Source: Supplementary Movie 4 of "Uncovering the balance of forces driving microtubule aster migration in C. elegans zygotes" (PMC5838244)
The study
The authors track pronuclei and centrosomes (which organise the microtubule asters) in one-cell C. elegans embryos, and remove selected components to work out the forces and drag acting on the asters.

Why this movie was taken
It shows a top-2(it7) goa-1/gpa-16(RNAi) embryo. The top-2(it7) mutation is used to obtain embryos with centrosomes but no male pronucleus; goa-1/gpa-16(RNAi) depletes dynein at the cell cortex. Single-plane DIC images in grey are overlaid with tracked positions. Dots are centrosomes, detected by GFP::TAC-1 fluorescence and projected through z; they are light and dark green in the frames, although the supplement's text says blue and red. The blue circle marks the female pronucleus and the black cross its centre; these marks are not present in every frame. One panel; the female pronucleus starts on the left, the future anterior side. One image stack every 6 s; the printed clock runs from -168 to 150 s, relative to a reference time chosen by the authors. Scale bar 10 µm.

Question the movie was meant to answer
How do the two centrosomes and the female pronucleus move, relative to the cell and to each other, when there is no male pronucleus and cortical dynein is depleted?

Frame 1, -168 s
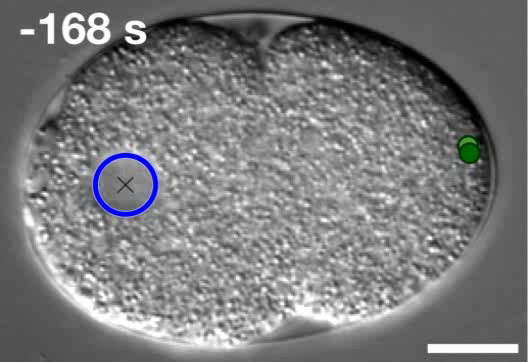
This one-cell *C. elegans* embryo is polarised and about to bring its pronucleus and centrosomes together. Normally the sperm delivers a male pronucleus with two centrosomes at the future posterior. Each centrosome nucleates a microtubule aster, and dynein on the female nuclear envelope walks toward microtubule minus ends, drawing that pronucleus to the asters. The asters then centre, probably helped by dynein hauling organelles through the cytoplasm, while cortical dynein anchored through GOA-1/GPA-16 pulls on them and helps separate the centrosomes. Here the centrosomes have no male pronucleus to hold them or add drag, and cortical pulling is depleted, so the movie tests what the remaining forces can do.

At -168 s the female pronucleus, a smooth, granule-free sphere about 7 µm wide, is still near the anterior end. The two TAC-1-marked centrosomes sit close to the posterior cortex, nearly 40 µm away, and overlap in projection, so they have barely separated, at least in this plane. Deep ingressions on both sides near mid-cell are the pseudocleavage furrow, a sign that actomyosin is contracting more strongly in the anterior half. The cortex therefore appears to be polarising, while long-range movement toward the asters has yet to show itself.

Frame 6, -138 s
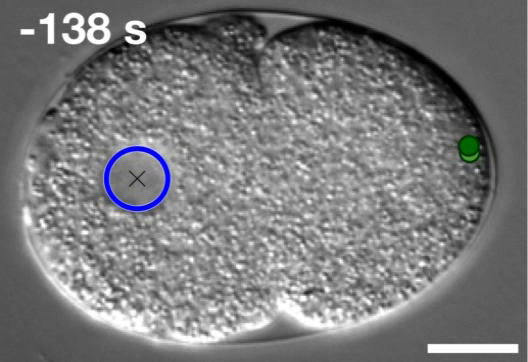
The female pronucleus has begun to leave the anterior end, while the centrosomes stay put. After hardly moving until about -156 s, it travels roughly 1.3 µm toward the posterior and slightly sideways in the next 18 s, around 4 µm/min. Two explanations fit. Cortical flow toward the anterior drives a return flow of deep cytoplasm toward the posterior, which could carry the pronucleus; or the first long astral microtubules may have reached its envelope, letting dynein pull. The asters are still more than 35 µm away, which argues for flow. However, in a comparison embryo from the same study, mutant for *zyg-12* and also depleted of GOA-1/GPA-16, the female pronucleus creeps only about 1 µm posteriorly in two minutes despite a deep furrow. Flow therefore probably supplies only part of this speed, though single embryos cannot settle it.

The pseudocleavage furrow tightens into narrower clefts, and the anterior cortex bulges beside one of them, showing that actomyosin contraction remains strong despite the loss of GOA-1/GPA-16. The two centrosomes remain overlapping at the posterior cortex. Their projected order reverses after they coincide at -156 s, by less than 1 µm, which suggests jostling or a swap of track identities, with no lasting separation or centring yet.

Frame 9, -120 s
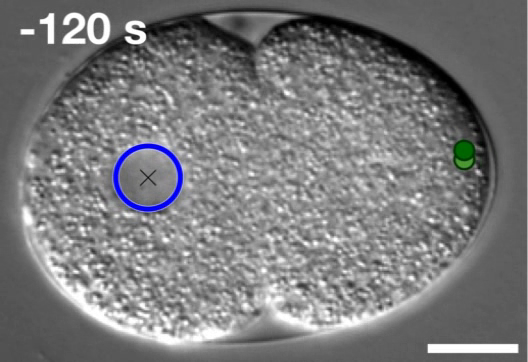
The female pronucleus keeps drifting toward the posterior, and the centrosomes may be starting to leave the cortex. The pronucleus advances about 1.2 µm, unevenly: roughly 1 µm in the first 6 s, then a near-stall and a smaller step. Its average of 4 µm/min is unchanged, with no sign yet of the acceleration expected once dynein on its envelope gains more microtubules. Both furrow clefts end up slightly closer to the anterior, consistent with continuing anterior cortical flow, so deep return flow can still add to the movement.

The centrosomes shift together about 0.6 µm inward, mostly early on, and by a similar distance toward the long axis. This is small but lasting, and could be early centring or local flow. They stay about 1 µm apart in projection, so any net force is moving them as a pair. The gap to the pronucleus falls to about 35 µm, mostly through pronuclear movement.

The anterior bulge retracts, leaving a wider space under the eggshell, which suggests that local contractility is remodelling.

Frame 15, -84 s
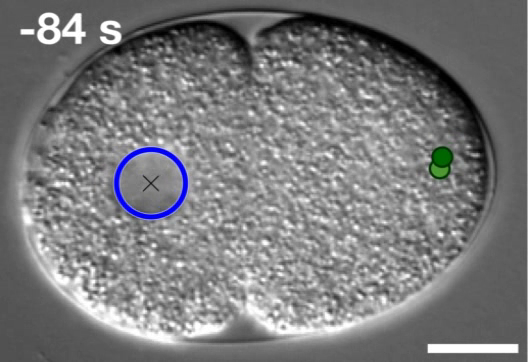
The asters now clearly begin moving inward, while the female pronucleus stalls. The two centrosomes travel together about 2.7 µm from the posterior cortex in 36 s, slowly at first and then at roughly 4-5 µm/min or more, so the small shift seen earlier was probably the onset of centring. The pronucleus wavers by a fraction of a micron, ends less than 1 µm away, mostly sideways, and enlarges slightly, probably through nuclear import.

Deep return flow would push the asters posteriorly, so it is unlikely to drive this movement. With cortical dynein depleted and no male pronucleus, likely drivers are dynein hauling organelles along microtubules or microtubules pushing against the posterior cortex. The gap to the pronucleus narrows to about 33 µm, and its failure to approach gives no sign of strong envelope-dynein pulling.

The centrosomes stay within about 1.5 µm in projection. Depleted cortical pulling is not enough to explain this: in a comparison embryo with the same RNAi but a male pronucleus, the centrosomes are already about 8 µm apart, on opposite sides of that nucleus, by this stage. The missing nuclear surface is the likelier cause. One furrow cleft shifts over 2 µm anteriorly, so cortical remodelling continues despite the pronuclear stall, weakening the case for simple flow-driven transport.

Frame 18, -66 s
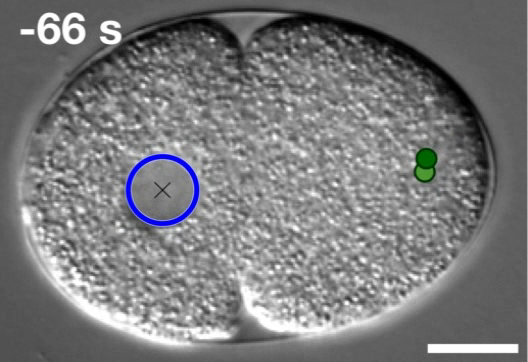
The asters accelerate away from the posterior cortex, and the female pronucleus ends its stall. The two centrosomes travel inward together by about 1.8 µm, from roughly 5 µm/min to just over 7 in the last 6 s. They move without a pronuclear load, consistent with inward forces growing as microtubules lengthen, probably through dynein-driven organelle transport. Pushing against the nearby cortex could still contribute, although it should weaken with distance.

The pronucleus moves about 1.5 µm at a fairly steady 5 µm/min, bringing the gap to about 30 µm. Its path leads posteriorly but drifts sideways, about 35° off the direct line to the asters. Uneven microtubule contact could skew a dynein pull in this way, and flow may add a sideways component; flow alone is unlikely to reach this speed.

The centrosomes remain only about 1.5 µm apart in projection, barely more than before, as expected while they have no nuclear envelope to slide on. One furrow cleft deepens by roughly 2 µm and the opposite cleft shifts about 1 µm anteriorly, so cortical contraction continues and some flow is still likely.

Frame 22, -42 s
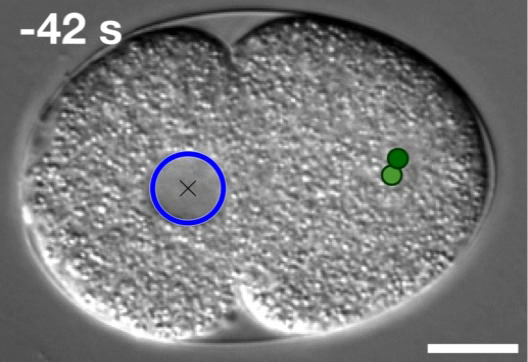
The asters and the female pronucleus now both speed up toward each other, as expected if more astral microtubules are engaging dynein. The paired centrosomes travel about 3.4 µm in 24 s, from roughly 7 to 10 µm/min, and are now some 10 µm from the posterior cortex. This rise with distance argues against cortical pushing as the main driver and favours dynein hauling organelles through the cytoplasm, without a male pronucleus to drag.

The pronucleus advances about 2.8 µm, averaging 7 µm/min instead of 5, which shrinks the gap to about 23 µm. It swings sideways and back, but its net path lies almost along the line to the asters. The earlier off-line drift was therefore transient, and envelope dynein now looks more plausible; such pulling would also draw the asters forward.

The centrosomes separate only slightly, from 1.5 to just under 2 µm in projection. The furrow clefts broaden as the anterior cortex retracts beside them, so cortical remodelling continues and flow may still help move the pronucleus.

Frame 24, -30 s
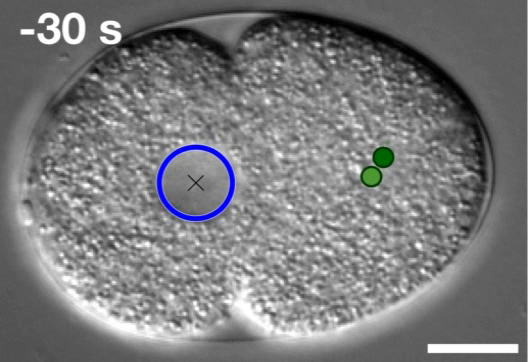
The asters keep closing on the female pronucleus at about 10 µm/min, but unevenly: they advance about 0.5 µm in the first 6 s and roughly 1.4 µm in the next. The pronucleus moves only about 1 µm in all, slipping from an average of 7 to about 5 µm/min, and the gap falls to around 20 µm. If envelope dynein alone pulled the two together, both should surge at once. The late aster burst has no matching pronuclear burst, so organelle transport within the asters probably adds force, although a single 6 s step is weak evidence.

The pronucleus first moves obliquely, then more nearly toward the asters, which keeps dynein capture plausible. The centrosome nearer the pronucleus leads, and the pair spreads from just under 2 to about 2.5 µm in projection. With no male nucleus to tether them, they may be responding to slightly different forces.

One furrow cleft becomes shallower, so cortical contraction may be starting to relax there.

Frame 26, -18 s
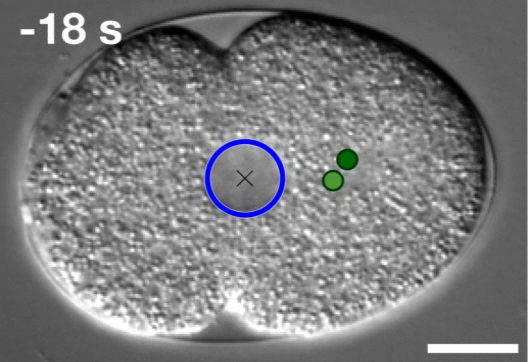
The female pronucleus and the asters now rush together, the signature expected of dynein on the nuclear envelope walking along many captured astral microtubules. The pronucleus jumps from about 5 to 27 µm/min in both 6 s steps, covering 5.4 µm, while the centrosomes advance about 4 µm (roughly 20 µm/min). Their gap halves from 20 to just over 10 µm. The combined closing speed, near 0.8 µm/s, is within the range known for dynein.

The matched surge supports mutual pulling, which the uneven steps before -30 s could not show; organelle transport may still add to the asters' movement. Cortical flow is now an unlikely main driver, since the pronucleus accelerates while one furrow cleft becomes shallower, suggesting relaxation.

The centrosome nearer the pronucleus leads at first, widening the pair from 2.5 to nearly 3 µm in projection; the spacing then holds. Pulling toward the pronucleus therefore moves them largely together.

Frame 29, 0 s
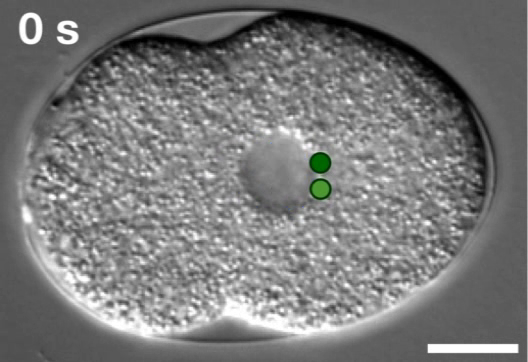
The female pronucleus meets the asters and the rush ends, as expected once envelope dynein has walked along the microtubules to the centrosomes. The pronucleus moves about 2.4 µm in the first 6 s (near 25 µm/min), then 1 µm, and by eye almost nothing in the last step, when its track ends. The centrosomes advance about 1 µm in each of the first two steps, then also stop. By -6 s they abut the posterior face of the pronucleus, so the reference time probably marks meeting.

The centrosome pair turns from oblique to transverse, placing both centrosomes against the envelope, where dynein probably holds them. Their spacing dips from 2.8 to 2.5 µm, then reaches about 3 µm, perhaps the first sliding apart along the envelope.

The shared stop suggests that mutual pulling drove most of the surge. Organelle transport may continue, but it must now move the pronucleus too. Both furrow clefts become shallower, showing that cortical contraction is relaxing.

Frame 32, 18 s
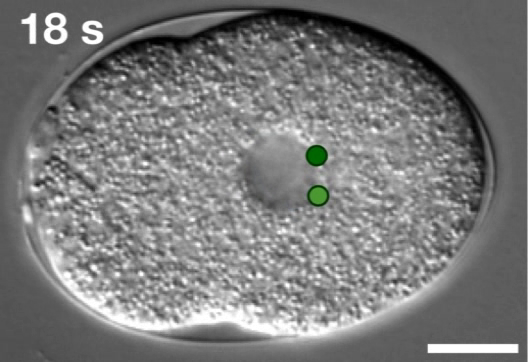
The centrosomes now slide apart along the posterior face of the female pronucleus, so the possible start of separation noted at 0 s is confirmed. Their projected spacing grows from about 3 to 4.5 µm at a steady 5 µm/min or so, with both moving outward by similar amounts while staying against the envelope. Envelope dynein is the likely driver: each aster's microtubules spread over the nucleus, and dynein pulling on them draws each centrosome around its own side. Microtubules pushing between the asters could contribute, but the pair separated little before meeting the nucleus, which favours an envelope-dependent force.

The pronucleus barely moves, and the centrosome midpoint shifts only about 0.3 µm anteriorly, much as sliding around a curved surface would give. The complex is still posterior to mid-cell, so its pause is not explained by having reached the centre. Nuclear drag alone explains it poorly too: in a comparison embryo with the same RNAi and two pronuclei, the centrosome pair keeps advancing at about 5-9 µm/min at this stage. Perhaps envelope dynein holds this pronucleus back toward the asters behind it, leaving little net force.

Both furrow clefts flatten further, so cortical contraction is fading as separation proceeds.

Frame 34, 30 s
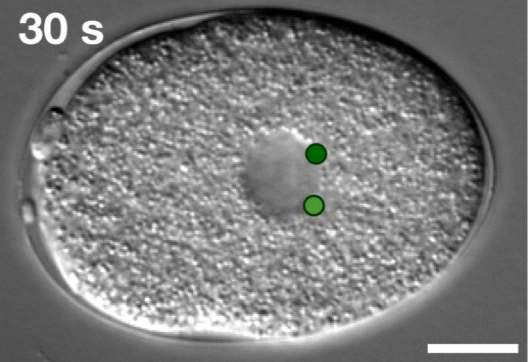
The centrosomes keep sliding apart around the posterior face of the female pronucleus, as expected if envelope dynein draws each aster around its own side. Their projected spacing grows from about 4.5 to 5.8 µm, at roughly 6-7 µm/min, so separation shows no sign of slowing. The movement is now uneven: one centrosome travels about 1.2 µm sideways and slightly anteriorly along the envelope, while the other barely moves. The pair's midpoint shifts almost 0.5 µm toward the moving centrosome, so part of this asymmetry may be a small displacement of the whole complex. Separation continues despite depleted cortical dynein, in keeping with a force generated at the nucleus.

The complex remains posterior to mid-cell with little net centring, so the net pull on the pronucleus along the long axis is still weak.

The pseudocleavage furrow has almost completely regressed. As the cortex rounds up, the space under the eggshell shifts toward the anterior pole, where a small rounded body, probably a polar body, now stands clear of the cell surface.

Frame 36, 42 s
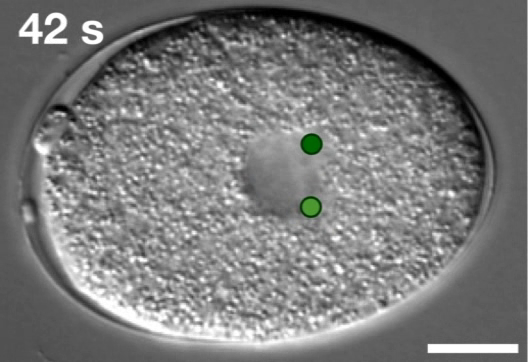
The centrosomes continue to slide around the posterior face of the female pronucleus without slowing, as expected if envelope dynein still has open nuclear surface ahead of each aster. Their projected spacing grows from about 5.8 to 7 µm, again near 6 µm/min, which puts them roughly 90° apart around the nucleus. The active side has switched: the centrosome that barely moved before now travels about 1.2 µm sideways and anteriorly in two similar steps, while its partner nets under 0.5 µm. The pair's midpoint swings back sideways by almost the same half micron it had just shifted. The asymmetry is therefore probably a side-to-side wobble of the asters and nucleus superimposed on even separation, with no lasting bias toward one aster's microtubules.

The centrosome midpoint shifts about 0.4 µm anteriorly, no more than sliding over a sphere predicts. The complex remains about 2 µm posterior to mid-cell, so centring has not visibly resumed.

The last furrow traces smooth out, while the anterior cortex draws back from the eggshell by over 0.5 µm as the relaxing cell rounds up.

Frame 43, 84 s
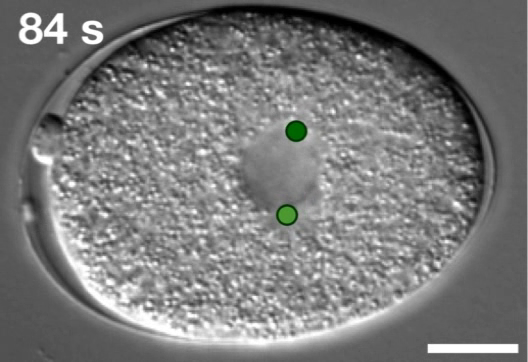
The centrosomes slide on around the female pronucleus until they sit almost on opposite sides of it, as expected if envelope dynein draws each aster toward uncovered nuclear surface. Their projected spacing grows from about 7 to 9.5 µm, roughly the pronuclear diameter, and their angular separation from about 90° to nearly 150°. Both now travel, each 2-3 µm along the envelope, so the alternating one-sided steps have evened out. Meanwhile the pronucleus loses its smooth round outline in this plane, with straighter edges converging on a centrosome, consistent with local pulling on the envelope.

Spacing grows more slowly, from about 6 µm/min before to nearer 3 by the end, but mainly because movement around a sphere increasingly points anteriorly rather than apart. Speed along the envelope changes little, giving no clear sign that the pull is weakening.

The centrosome midpoint advances about 2 µm, while the pronucleus shifts only a fraction of a micron and ends about 1.5 µm posterior to mid-cell. This is therefore mostly repositioning on the nucleus, not centring. The centrosome axis remains almost transverse, without lasting rotation toward the long axis.

The anterior cortex withdraws almost 1 µm further from the eggshell, which itself moves mid-cell slightly closer to the pronucleus.

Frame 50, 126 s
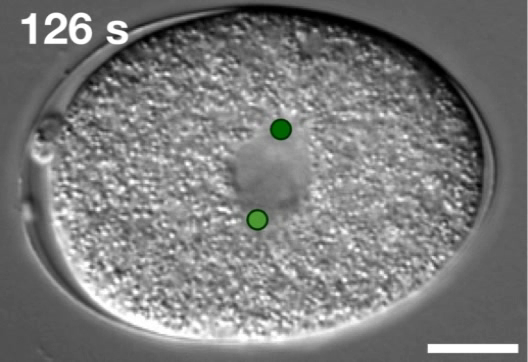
The whole complex now starts to centre, after the centrosomes had been repositioning on a nearly stationary nucleus. The female pronucleus drifts about 1 µm anteriorly, mostly early and again after 114 s, with a lull between, leaving it within about 1 µm of mid-cell. With cortical dynein depleted, organelles hauled along the asters' microtubules are a plausible driver, slowed by the nuclear load; the small distance keeps this tentative.

The centrosomes travel further, their midpoint advancing about 2.5 µm, so the extra distance is sliding on the envelope. They finish close to 180° apart, where envelope dynein pulling each aster toward uncovered surface should balance. Their spacing grows from about 9.5 to 10.4 µm, with a late widening that sliding alone explains poorly and that may reflect slight detachment from the envelope or nuclear stretching.

One centrosome moves about twice as far anteriorly as the other, tilting their axis from about 6° to nearly 15° off transverse. The tilt levels off from about 102 s, so alignment with the long axis has at most begun.

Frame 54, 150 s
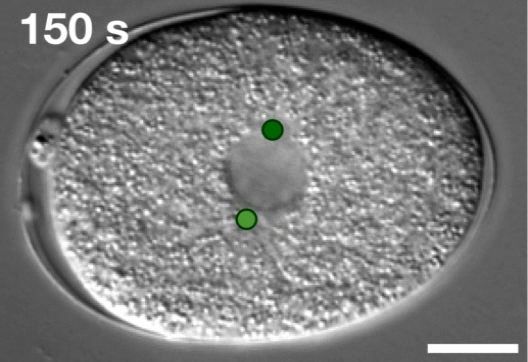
The complex keeps centring slowly, and the two asters reach a near-balance across the nucleus. Both centrosomes move about 1 µm anteriorly in small, uneven steps, with little advance in their midpoint between 138 and 144 s. The female pronucleus nets only about 0.5 µm, wavering back slightly, and now lies at about mid-cell. Organelle hauling along the asters remains a plausible driver, although part of the centrosomes' advance is sliding on the envelope.

Their spacing holds near 10.4 µm, so envelope dynein is probably pulling each aster equally toward both faces. This plateau argues against continuing detachment or nuclear stretching, suggested by the widening at 126 s.

Faint rows of granules seem to radiate from the centrosomes, consistent with long astral microtubules ordering the cytoplasm. The centrosome axis stays about 16° off transverse, so centring of the pronucleus here outpaces alignment. Loss of cortical pulling can disturb this rotation (PMC5552355), but it is not a sufficient explanation: in a comparison embryo with the same RNAi and both pronuclei, the axis has turned to about 75° off transverse by this time. The lone pronucleus, or its arrival close to mid-cell, may matter more. The movie ends with the pronucleus intact and any later rotation unseen.

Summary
In the *C. elegans* zygote, dynein on the female nuclear envelope walks toward the centrosomes, while dynein hauling organelles is thought to pull asters toward the cell centre. At -168 s the female pronucleus and posterior centrosomes lay nearly 40 µm apart, with a strong pseudocleavage furrow between them. The pronucleus drifted posteriorly from about -156 s, perhaps carried partly by cytoplasmic flow. The asters left the posterior cortex slowly from about -138 s and accelerated to 10 µm/min by -42 s. Between -30 and -18 s the pronucleus surged at 27 µm/min and the asters at about 20, consistent with mutual pulling. They met between -6 and 0 s, posterior to mid-cell, as the furrow relaxed. The centrosomes then slid around the pronucleus, their spacing growing from about 3 to 10.4 µm by 126 s. The pronucleus centred slowly after 84 s, reaching about mid-cell by 150 s with the centrosome axis still nearly transverse.

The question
The movie answers how they move clearly, but which forces move them only partly. Relative to the cell, the centrosomes migrate about 17 µm anteriorly and the pronucleus about 17 µm posteriorly before meeting. Relative to each other, the centrosomes stay within 3 µm until meeting, then move to opposite sides of the pronucleus. The -168, -66 and -18 s frames show approach; 42 and 150 s show separation and slow centring. A male pronucleus is therefore not required for aster migration, meeting or later separation here. The study's other movies help assign forces, but each shows one embryo; depletion measurements and 3D pronuclear tracks are still needed, since the female track ends near meeting.

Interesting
The centrosomes separated mainly after contacting the female pronucleus, as though any nuclear envelope can serve as their track. With the same RNAi and a male pronucleus, they were already 8 µm apart at -78 s, so cortical depletion alone does not keep them together. I am fairly confident of the timing and moderately of the cause. In the *zyg-12* embryo with depleted cortical dynein, spacing still crept from about 3 to 7 µm in the 144 s after half-centration, and partial separation is reported without either pool (PMC10627822). Inactivating ZYG-12 at meeting should therefore slow separation, not abolish it.

The asters accelerated from 5 to 10 µm/min while the pronucleus was still over 20 µm away. Growing microtubules may recruit more organelle-bound dynein: the asters of the *zyg-12* embryo, not attached to its pronuclei, reached about 12 µm/min. The later surge above 20 probably needs envelope dynein. From -78 to -42 s these asters moved at about 8 µm/min, against 5 with a male pronucleus, as lower drag would predict. I am moderately confident. Depleting RAB-5, RAB-7 or RILP-1, or imaging organelles and microtubule lengths, would test this.

The pronucleus paused from about 0 to 84 s, while the centrosome midpoint kept advancing, about 6 µm by 150 s. Nuclear drag alone explains this poorly, because a two-pronucleus complex with the same RNAi kept centring. Asters on the posterior face may pull the pronucleus back until they reach its sides; retreat of the anterior cortex also brought mid-cell closer. Confidence is low. Tracking the nucleus in 3D, varying its size and ablating one centrosome could separate these ideas.

